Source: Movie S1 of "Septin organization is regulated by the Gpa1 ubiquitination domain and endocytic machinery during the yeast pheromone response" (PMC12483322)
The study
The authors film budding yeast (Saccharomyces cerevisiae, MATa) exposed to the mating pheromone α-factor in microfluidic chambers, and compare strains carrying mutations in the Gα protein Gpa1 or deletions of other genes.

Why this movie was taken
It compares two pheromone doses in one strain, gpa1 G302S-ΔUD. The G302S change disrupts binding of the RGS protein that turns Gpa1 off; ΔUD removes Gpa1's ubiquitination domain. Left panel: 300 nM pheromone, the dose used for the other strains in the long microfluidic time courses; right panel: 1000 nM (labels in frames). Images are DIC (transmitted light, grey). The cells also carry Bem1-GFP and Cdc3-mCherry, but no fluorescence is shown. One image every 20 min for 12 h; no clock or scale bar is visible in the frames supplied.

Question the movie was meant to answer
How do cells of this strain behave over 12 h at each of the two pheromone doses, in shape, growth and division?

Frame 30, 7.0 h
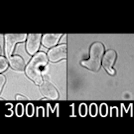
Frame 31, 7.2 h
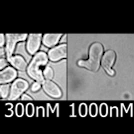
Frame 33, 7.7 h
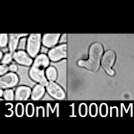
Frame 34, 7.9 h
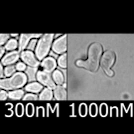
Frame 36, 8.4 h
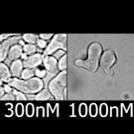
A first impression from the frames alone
A strain expected to be hypersensitive escapes arrest at 300 nM but not visibly at 1000 nM. Seen: at 300 nM cells polarize, then bud by about 6.0-6.2 h and small cells later crowd the field; at 1000 nM neither of two cells makes a convincing bud neck. Established: blocking RGS action on the Gα should prolong Gβγ signalling, so early escape is unexpected. Inference: losing the ubiquitination domain may let Gpa1 accumulate or stay where it recaptures Gβγ, so arrest fails unless receptor occupancy is high; Bar1 removing pheromone at the lower dose could give the same result without any change in Gpa1.

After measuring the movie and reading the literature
Mutant yeast escape mating arrest at lower dose
In this movie two of five yeast cells with a double Gpa1 mutation were seen to bud again by about six hours at the lower pheromone dose while neither of two did so at the higher dose, which the paper itself reports and explains.

What could not be tested comes first: there is no many-cell time-to-bud measurement across doses, no Gpa1 abundance and no bar1Δ strain in what I could open, and the paper's other movie lacks this strain.

Yeast exposed to mating pheromone stop dividing and grow projections; how long they hold that arrest depends on dose and on how G-protein signalling is switched off. The first reader saw a strain, RGS-resistant but also lacking Gpa1's ubiquitination domain, escape at 300 nM and not at 1000 nM.

That is what the pixels show, in few cells. At 300 nM, five cells are in view from about 4 h. The central one forms an oval bud on a clear neck by 6.0 h, and two more by 7.0 h; the upper-left one has a bud by 6.3 h. The other three show no bud in view through frame 34, though all are cut by the edge. At 1000 nM neither of two cells buds; both make projection after projection. Two of five against none of two is no proof (p = 0.48). The later field of small round cells supports division, but large shaped cells also enter from the edges, so crowding cannot be read as a division rate. The 1000 nM panel has 31 distinct images against 36, freezing at every seventh, so its clock may be stretched. It still runs past 6 h.

The interpretation is partly supported. Early escape is not unexpected once the second mutation is considered. The authors cite earlier work that losing the ubiquitination domain lowers sensitivity, and conclude that it counteracts G302S. Their halo assay puts the double mutant on the wild-type curve. Longer responses at higher dose are known for this pathway. That Gpa1 accumulates and recaptures Gβγ is untested, and a related mutant with less Gpa1 signals more weakly, against a simple version.

Bar1 is the main rival. No bar1 deletion is listed, so it may help set the dose threshold. It does not readily explain why G302S at 300 nM is said never to revert; in Movie S2, neither of two outlined G302S cells evidently buds, but neither do two wild-type cells.

The paper already reports the finding in its text, the video legend and the Fig S8 legend. Figs 1, 9, 10, 11 and S2 show septins and no arrest timing. What remains is that first buds here come near 6 h where the text says 8 h. This is a confirmed observation, already in print.

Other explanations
1) Bar1 depletion of pheromone. For: the strain is listed as BY4741-based with no bar1 deletion; my text search found no mention of Bar1; the 300 nM field holds more cells. Against: flowed medium with a tracer dye; G302S at 300 nM in the same device is said never to revert; MAPK time courses in bar1Δ are reported consistent with dose-to-duration encoding. About 10% as the main cause of the strain effect, up to 35% as a contributor to the dose dependence. 
2) Chance in what this movie shows: on tracked cells alone it cannot be excluded (p = 0.48). As an explanation of the paper's general statement, about 4%, since Fig S8's legend says cells stay arrested at 1 µM. 
3) Local flow failure in one chamber: not testable here; the authors describe the escape as general. About 4%. 
4) Non-responding cells overgrow the field: excluded for the two observed buds, whose parents polarized first and are followed continuously; not excluded for part of the late crowding.

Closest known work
PMC12483322 (source; opened, relevant sections): same strain, doses, observation and explanation. What is left is only a timing detail, first buds near 6 h in this field against 8 h in the text, plus the uneven sampling of the panels. It cites DiBello 1998 and Wang 2005b for sensitivity (not opened; not found in the searches). PMC2543107 (opened, passages): dose-to-duration encoding in the same pathway, with bar1Δ data cited; different strain and a model of MAPK activity, not budding. PMC11847538 (opened, in part): miy1Δ raises Gpa1 polyubiquitination, lowers Gpa1, and also weakens Fus3 activation. It supports ubiquitination controlling Gpa1 amount, but it goes against a simple rule that more Gpa1 means weaker signalling. PMC9394524 (search listing only): RGS phosphorylation and cytokinesis; not a match.

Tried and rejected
Counting cells in the 300 nM field as a division rate: rejected, cells enter from the edges. The hooked tip at 1000 nM as an aborted bud: rejected, it does not grow. Outline area at 1000 nM as an exact growth measure: rejected, the mask includes debris and halo. Tracked-cell statistics as proof of a dose effect: rejected, 2/5 against 0/2, p = 0.48. Movie S2 as a strict control: rejected, four outlined cells, no 1000 nM condition, not this strain. The searches did not bring up the cited ΔUD sensitivity papers.

